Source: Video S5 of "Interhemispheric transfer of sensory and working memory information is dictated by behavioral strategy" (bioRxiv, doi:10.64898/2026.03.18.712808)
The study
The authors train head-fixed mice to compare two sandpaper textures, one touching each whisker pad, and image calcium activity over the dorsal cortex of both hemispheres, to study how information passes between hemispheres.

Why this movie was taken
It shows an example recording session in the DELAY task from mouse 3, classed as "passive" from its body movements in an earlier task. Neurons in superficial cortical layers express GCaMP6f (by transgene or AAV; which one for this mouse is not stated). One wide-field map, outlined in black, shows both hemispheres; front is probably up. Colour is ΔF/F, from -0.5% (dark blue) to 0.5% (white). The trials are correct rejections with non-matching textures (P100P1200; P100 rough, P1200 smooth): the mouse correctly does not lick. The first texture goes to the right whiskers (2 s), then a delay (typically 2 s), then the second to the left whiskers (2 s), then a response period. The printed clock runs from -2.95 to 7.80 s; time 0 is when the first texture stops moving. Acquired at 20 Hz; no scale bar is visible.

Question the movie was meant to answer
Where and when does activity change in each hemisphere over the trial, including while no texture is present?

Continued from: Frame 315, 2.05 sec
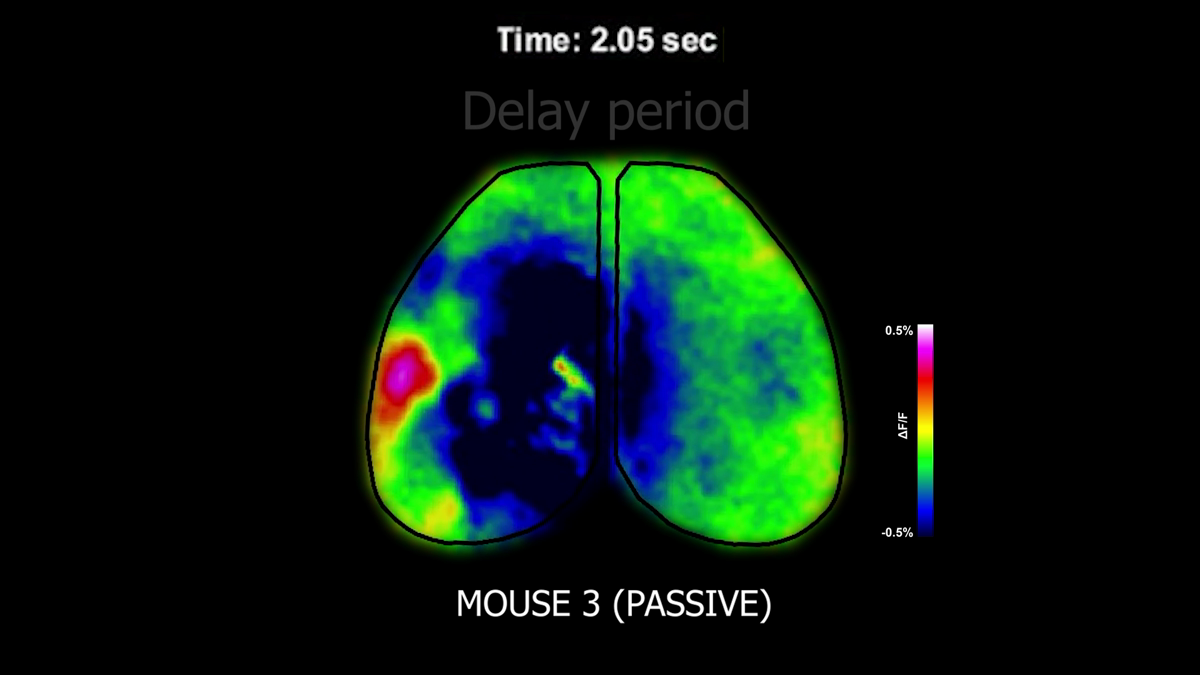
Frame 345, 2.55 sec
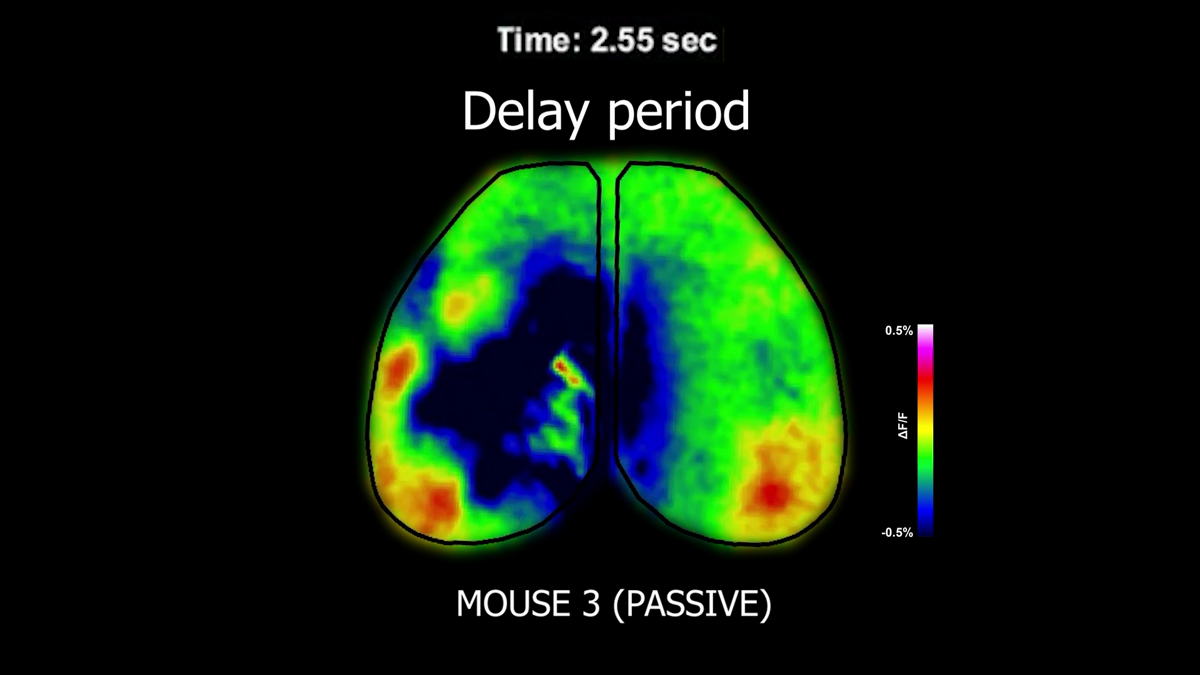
Activity moves from touch cortex to posterior cortex, and the right hemisphere forms its first clear focus. Neurons in the left lateral focus fall from about 0.4% to 0.2% by 2.40 s and then hold, supporting a brief offset response. The trough beside them spreads laterally, perhaps through local suppression or blood-volume absorption.

Left posterior-lateral neurons climb to about 0.15 to 0.2%, mostly by 2.30 s. The matching right region starts weakly at 2.15 to 2.20 s, then rises steeply after 2.40 s to about 0.2 to 0.25%. This order could reflect callosal transfer between posterior association areas; in earlier work, passive mice held short-term texture memory posteriorly. However, the delay is not free of stimuli: in a companion body-camera movie of a passive mouse in this task, the second texture comes into view before the first has left. Hearing, seeing or expecting them could produce the same sequence, so transfer is unproven.

The left frontal patch returns after 2.40 s, reaching just above baseline. Part of this late rise is shared with the right hemisphere, but the patch gains more, perhaps through renewed whisking.

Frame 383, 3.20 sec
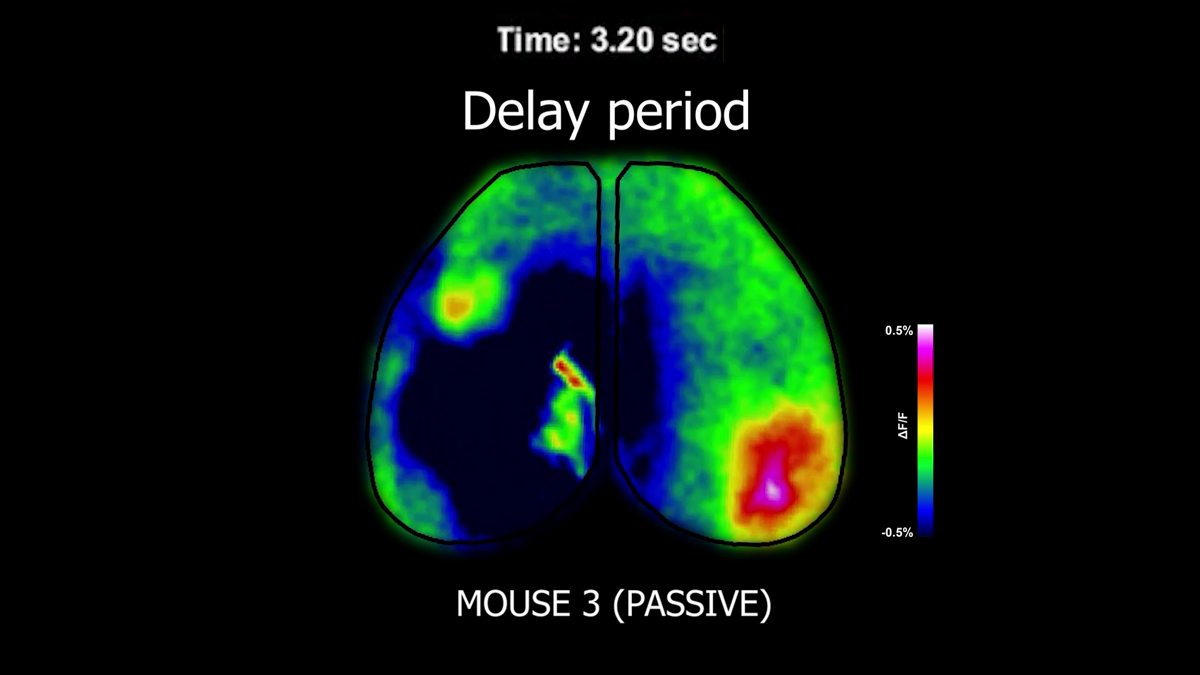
Activity now shifts clearly from left to right posterior cortex. Right posterior neurons climb from about 0.25% to 0.45% by 2.90 s and hold there, while left posterior-lateral neurons fall from about 0.2% to below baseline. The right rise lasts about half a second and then plateaus, with no touch focus, resembling the left response before first contact. Expectation, or sight or sound, of the second texture on the left could therefore drive it; so could callosal transfer of memory, as rise and fall overlap. Its early start slightly weakens a purely approach-driven reading: in the companion body-camera movie the second texture comes into view only about 1.2 s after the first begins to leave, although that session's delay may differ.

The left lateral focus drops to about -0.2%, leaving no sustained touch-cortex signal through the delay. The left frontal patch instead grows to about 0.1% by 2.75 s and fades only slightly, so whisking, preparation or memory could maintain it independently of touch.

The trough engulfs most of left posterior cortex, and both frontal areas dip after 3.10 s, a partly shared change. Because right frontal cortex shows no comparable early plunge during its own posterior response, my earlier link between that fall and stimulus side looks weaker.

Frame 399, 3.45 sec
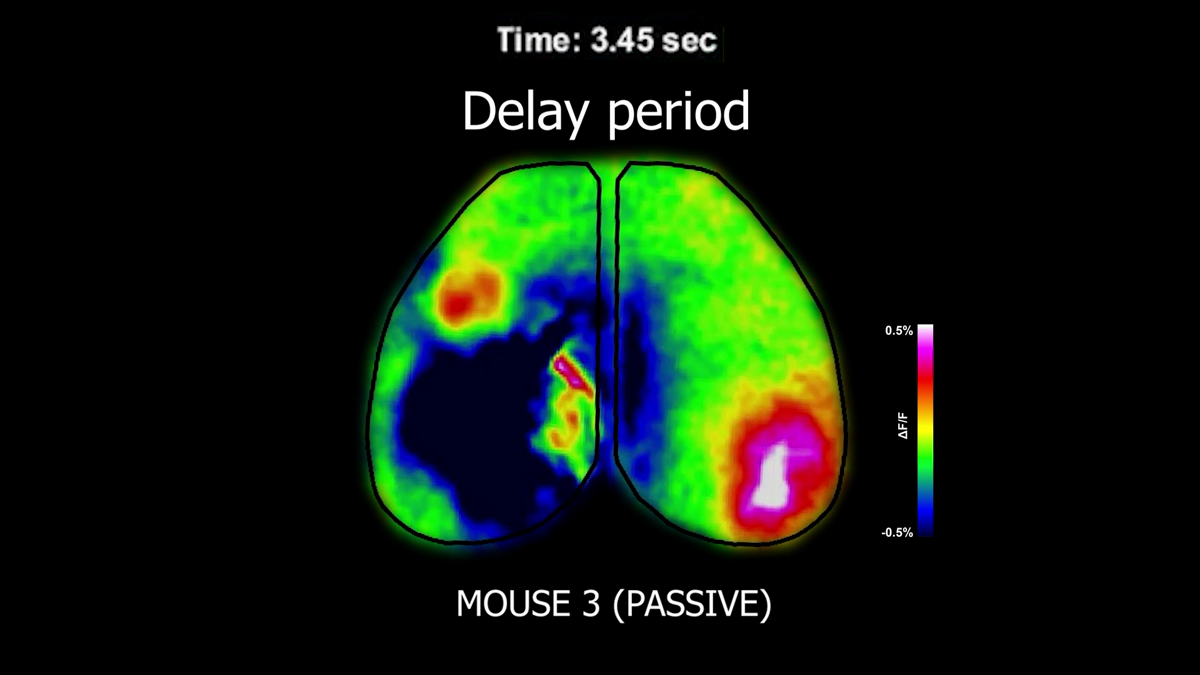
Cortex on both sides becomes more active together late in the delay, probably because arousal or movement rises as the second texture approaches. After little change until 3.30 s, most of the right hemisphere gains roughly 0.1% by 3.45 s, and left frontal and lateral cortex also rises. Blood-related change or brain motion could contribute: the jagged medial patch brightens too, with its outline unchanged.

Local activity probably adds to this swing. The left frontal patch, especially its medial part, gains up to about 0.25% and broadens, fitting renewed whisking or preparation; a memory signal is possible, but this late increase need not carry texture information. The left frontal-medial trough also lifts beside it, while its posterior core stays at the floor.

Right posterior neurons reach the 0.5% ceiling over a wider core, and activity around them spreads forward toward probable barrel cortex, to about 0.4%. The right hemisphere may be preparing for the left whiskers to be touched, or answering stronger sensory signs of approach. No separate right touch focus appears, so whisker contact is not yet evident, and the left lateral focus stays below baseline.

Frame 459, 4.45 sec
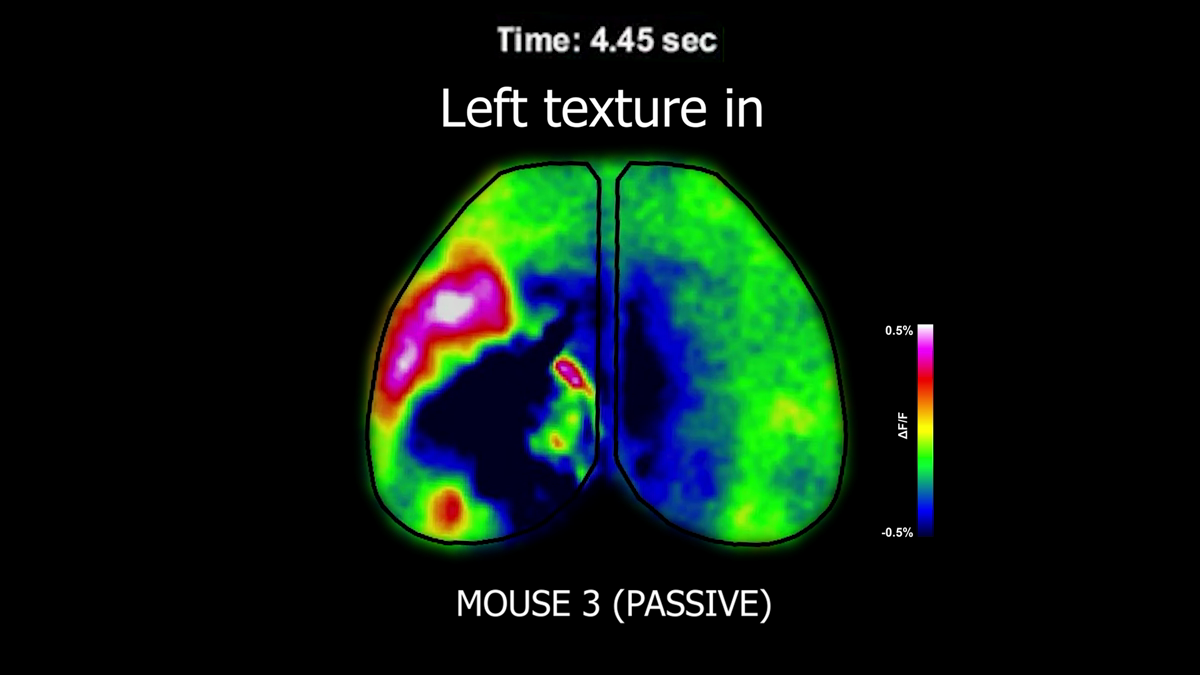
Right posterior activity moves forward into probable barrel cortex as the second texture arrives at the left whiskers, and the left hemisphere then takes over. Forward neurons on the right climb to the 0.5% ceiling by 3.80 to 4.00 s while the posterior core weakens, so the peak shifts from probable posterior association cortex toward touch cortex. Side, place and timing fit first contact on the left whiskers, perhaps joined by input from posterior cortex. The response is brief: both parts collapse after 4.05 s, to about 0.1% by 4.30 s and below baseline by 4.45 s.

The left hemisphere grows meanwhile. Left frontal neurons stay near 0.25 to 0.3% until 3.90 s, then jump to the ceiling by 4.10 s. The left lateral focus emerges around 3.95 s and nears the ceiling by 4.45 s, and a small posterior focus appears at 3.80 s and persists at about 0.3%. Callosal input could contribute, but bilateral whisking is also plausible; secondary somatosensory cortex can respond to both sides.

Medial and frontal cortex on both sides also falls after 4.10 s, indicating a shared state or blood component. The left foci withstand this drop, so their activity is local, but it does not establish transferred memory.

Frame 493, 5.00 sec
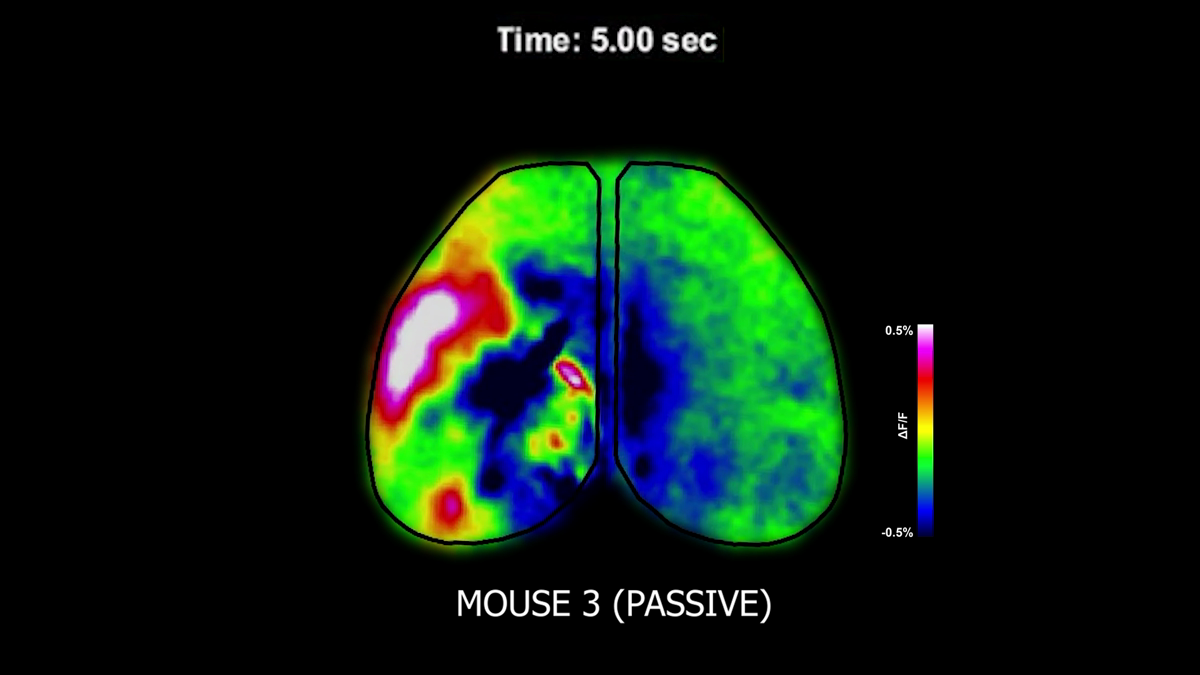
The left hemisphere keeps building activity while the second texture is at the left whiskers, and its centre moves from frontal toward lateral cortex. Lateral neurons, in probable barrel or secondary somatosensory cortex, bring two small cores to the ceiling that fuse by 4.75 s, while the medial part of the frontal patch slips from about 0.4% to 0.3%. Callosal or bilateral touch input could drive this, as could whisking, face movement or lick-related control, so it does not show that the textures are being compared.

Left posterior-lateral cortex rises from the floor to about -0.1%, mostly after 4.60 s, and its posterior focus strengthens to about 0.35%. Release from suppression or blood-volume recovery could contribute, as could renewed association-area activity.

The right hemisphere instead loses the rest of its posterior and forward activity and sits about 0.3% below baseline, so its response to the left texture was brief although contact probably continues. Rapid adaptation or suppression from the active left side could explain this, as could blood absorption. The label disappears at about 5.00 s, but, as with the first texture, this need not mark withdrawal.

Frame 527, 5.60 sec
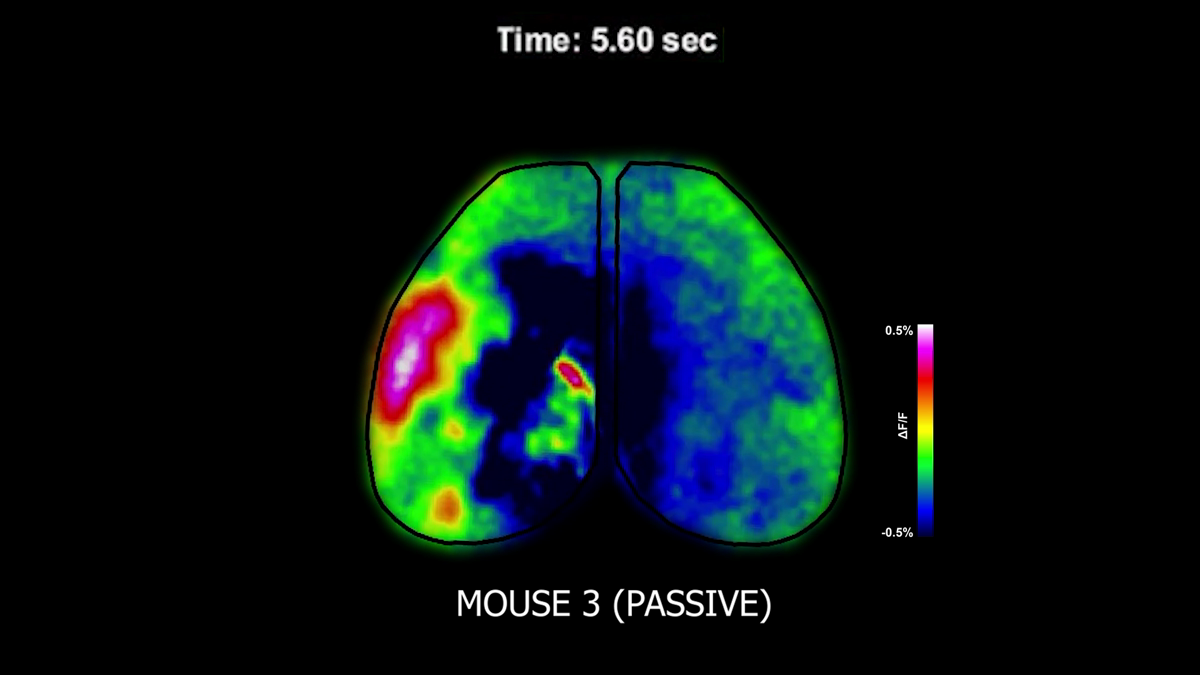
Left lateral cortex holds its strong response while its frontal partner lets go, probably with the second texture still at the left whiskers. Lateral neurons, in probable barrel or secondary somatosensory cortex, stay at the ceiling until 5.40 s, then shrink to a small core by 5.60 s. The medial frontal patch instead fades from about 0.3% to near or just below baseline, and weakens even as both hemispheres rise around 5.30 to 5.40 s, so its loss is partly local. As with the first texture, frontal activity fades first, perhaps as whisking or face movement subsides. The lateral response, however, outlasts the earlier one, which makes simple, quickly adapting touch less likely; continued whisking, callosal input or comparison could sustain it.

After 5.40 s dorsal cortex falls broadly on both sides, and the left trough merges across probable motor and parietal areas, suggesting a shared state or blood-related drop plus left-sided suppression. The left posterior focus falls to about 0.2%, while a small spot between it and the lateral focus persists near 0.1%. The brief right-hemisphere touch focus does not return.

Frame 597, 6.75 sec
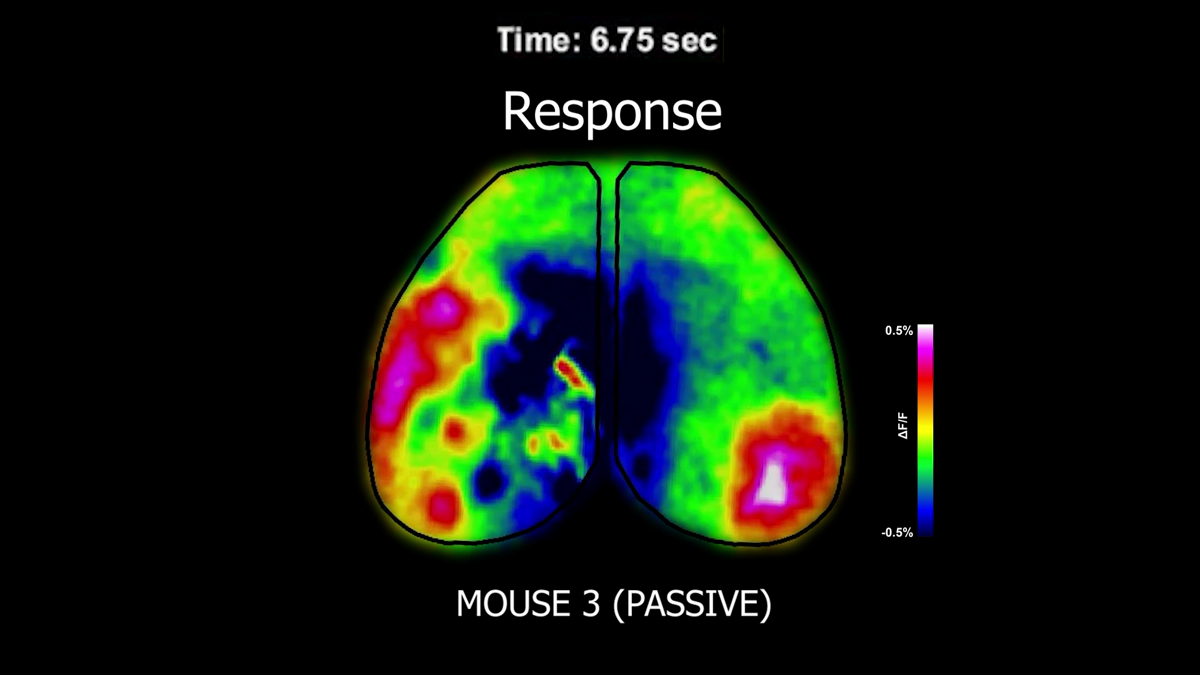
Right posterior cortex switches on strongly as the response period begins, around when the second texture should leave the left whiskers. Neurons there are at or below baseline when "Response" fades in at about 6.05 s, pass about 0.15% by 6.20 s and 0.3% by 6.35 s, and reach the 0.5% ceiling by 6.75 s. The timing fits a 2 s presentation ending near 6 s, and the side mirrors left posterior cortex switching on as the first texture left. Sight or sound of the departure could drive it, as could callosal input, a response cue or a no-lick decision. The hot spot stays posterior this time, with no lasting spread into probable barrel cortex, so renewed touch is unlikely.

Left lateral neurons fade from the ceiling to about 0.3% by 6.15 s, then rebound to about 0.4%, with a second core emerging toward the front by 6.75 s. The medial frontal patch recovers from near the floor to about 0.15%. Licking should be absent in these trials, so renewed whisking or face movement is likelier. The left posterior spots also gain, and the posterior trough shrinks after 6.15 s, partly reflecting a rise shared by both hemispheres.

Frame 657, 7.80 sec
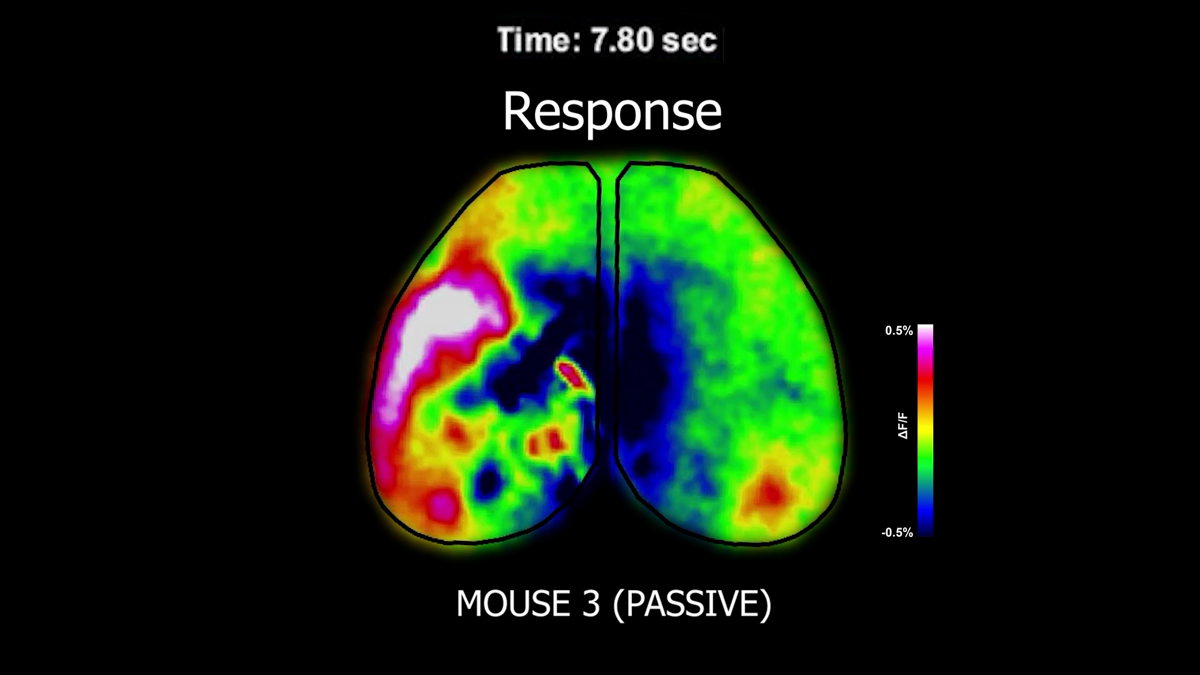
Left lateral and frontal cortex becomes most active after the second texture has probably gone, while the right posterior response dies away. Left anterior-lateral neurons, in probable face or barrel sensorimotor cortex, reach the ceiling by 7.10 s and keep a small core there as both hemispheres fall by 7.40 s. They then expand into a broad band at the ceiling by 7.80 s. Part of this late growth is shared, since the right hemisphere and jagged medial patch also rebound, but the left band gains far more.

Touch is an unlikely driver now, so whisking, face or jaw movement, or activity linked to withholding licks seems likelier.

Right posterior neurons drop from the ceiling to about 0.25% by 7.40 s and do not join the rebound, fitting a transient response around the texture's departure or the response cue. The right hemisphere ends without a touch focus: its probable barrel cortex was active only briefly, around 4 s. The movie thus shows activity changing sides posteriorly, but does not establish transferred texture memory.

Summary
Whisker inputs largely cross to the opposite hemisphere, callosal axons link the two sides, and GCaMP6f reports pooled superficial activity. Left posterior cortex switches on first, from -2.25 s, probably anticipating or sensing the first texture's approach. The left lateral focus, probably barrel or secondary somatosensory cortex, rises from -0.90 s, peaks at about 0 s and is low by 1.20 s, while a frontal partner fades sooner. It rebounds to about 0.4% at 2.05 s, probably as the texture leaves; activity then spreads back to left posterior cortex, and the focus falls below baseline by 3.20 s.

Right posterior cortex takes over from 2.40 s and reaches the 0.5% ceiling by 3.45 s. Its peak moves forward into probable right barrel cortex by 4.00 s as the second texture arrives, then collapses by 4.30 s. Left frontal and lateral cortex then dominates, at the ceiling from 4.10 s to about 5.40 s, although the left whiskers are touched. Right posterior cortex reactivates, peaking at 6.75 s. The left lateral-frontal band is strongest at 7.80 s. Left medial cortex stays near the floor for much of the trial, and shared swings affect both sides.

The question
Partly. The movie shows clearly where and when signals change, but not what they carry. Left cortex responds around the first texture (-0.55 s). Around the start of the delay, activity passes from left lateral to left posterior cortex (2.05 to 2.30 s). Right posterior cortex then grows (2.55 to 3.45 s), while a left frontal patch persists. At the end of the delay activity moves forward into probable right barrel cortex (3.80 to 4.05 s). During the rest of the second texture, left lateral-frontal cortex dominates (4.45 s).

The posterior left-to-right shift could be callosal transfer, but both textures move during the delay in a companion body-camera movie, so sensing or expecting them could also explain it. One session with one trial type, no behaviour trace and a saturating scale cannot separate these.

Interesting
1. Posterior cortex opposite each texture activates before contact and again around its probable departure (2.05 to 2.30 s on the left, 6.75 s on the right). Expectation, sight or sound are all possible; a related task ran in the dark and still showed posterior association activity just before touch (PMC7142160). I am confident of the pattern, not its cause. Test it in full darkness with masking noise, with textures stopped beyond whisker reach, and by silencing callosal axons during the delay.

2. The right hemisphere's probable touch response to the left texture is brief (about 3.80 to 4.10 s), while left lateral-frontal cortex dominates left-whisker touch and grows further after probable withdrawal (7.80 s). It may reflect whisking, face movement, withheld licking or lateralised processing; I am confident of the asymmetry, not its cause. Test it by swapping texture sides, filming the face, comparing hit trials, and passively deflecting the left whiskers.

3. Left medial cortex sits at the floor from before touch, while a fixed, jagged patch within it brightens to about 0.45% by 4.45 s. The trough could be suppression, seen in posteromedial and retrosplenial areas before touch in related work (PMC7142160), or blood absorption; the patch follows the shared swings and is probably vessel-related. My confidence is low to moderate. Test both with a calcium-independent reference channel, GFP-only mice and two-photon imaging.

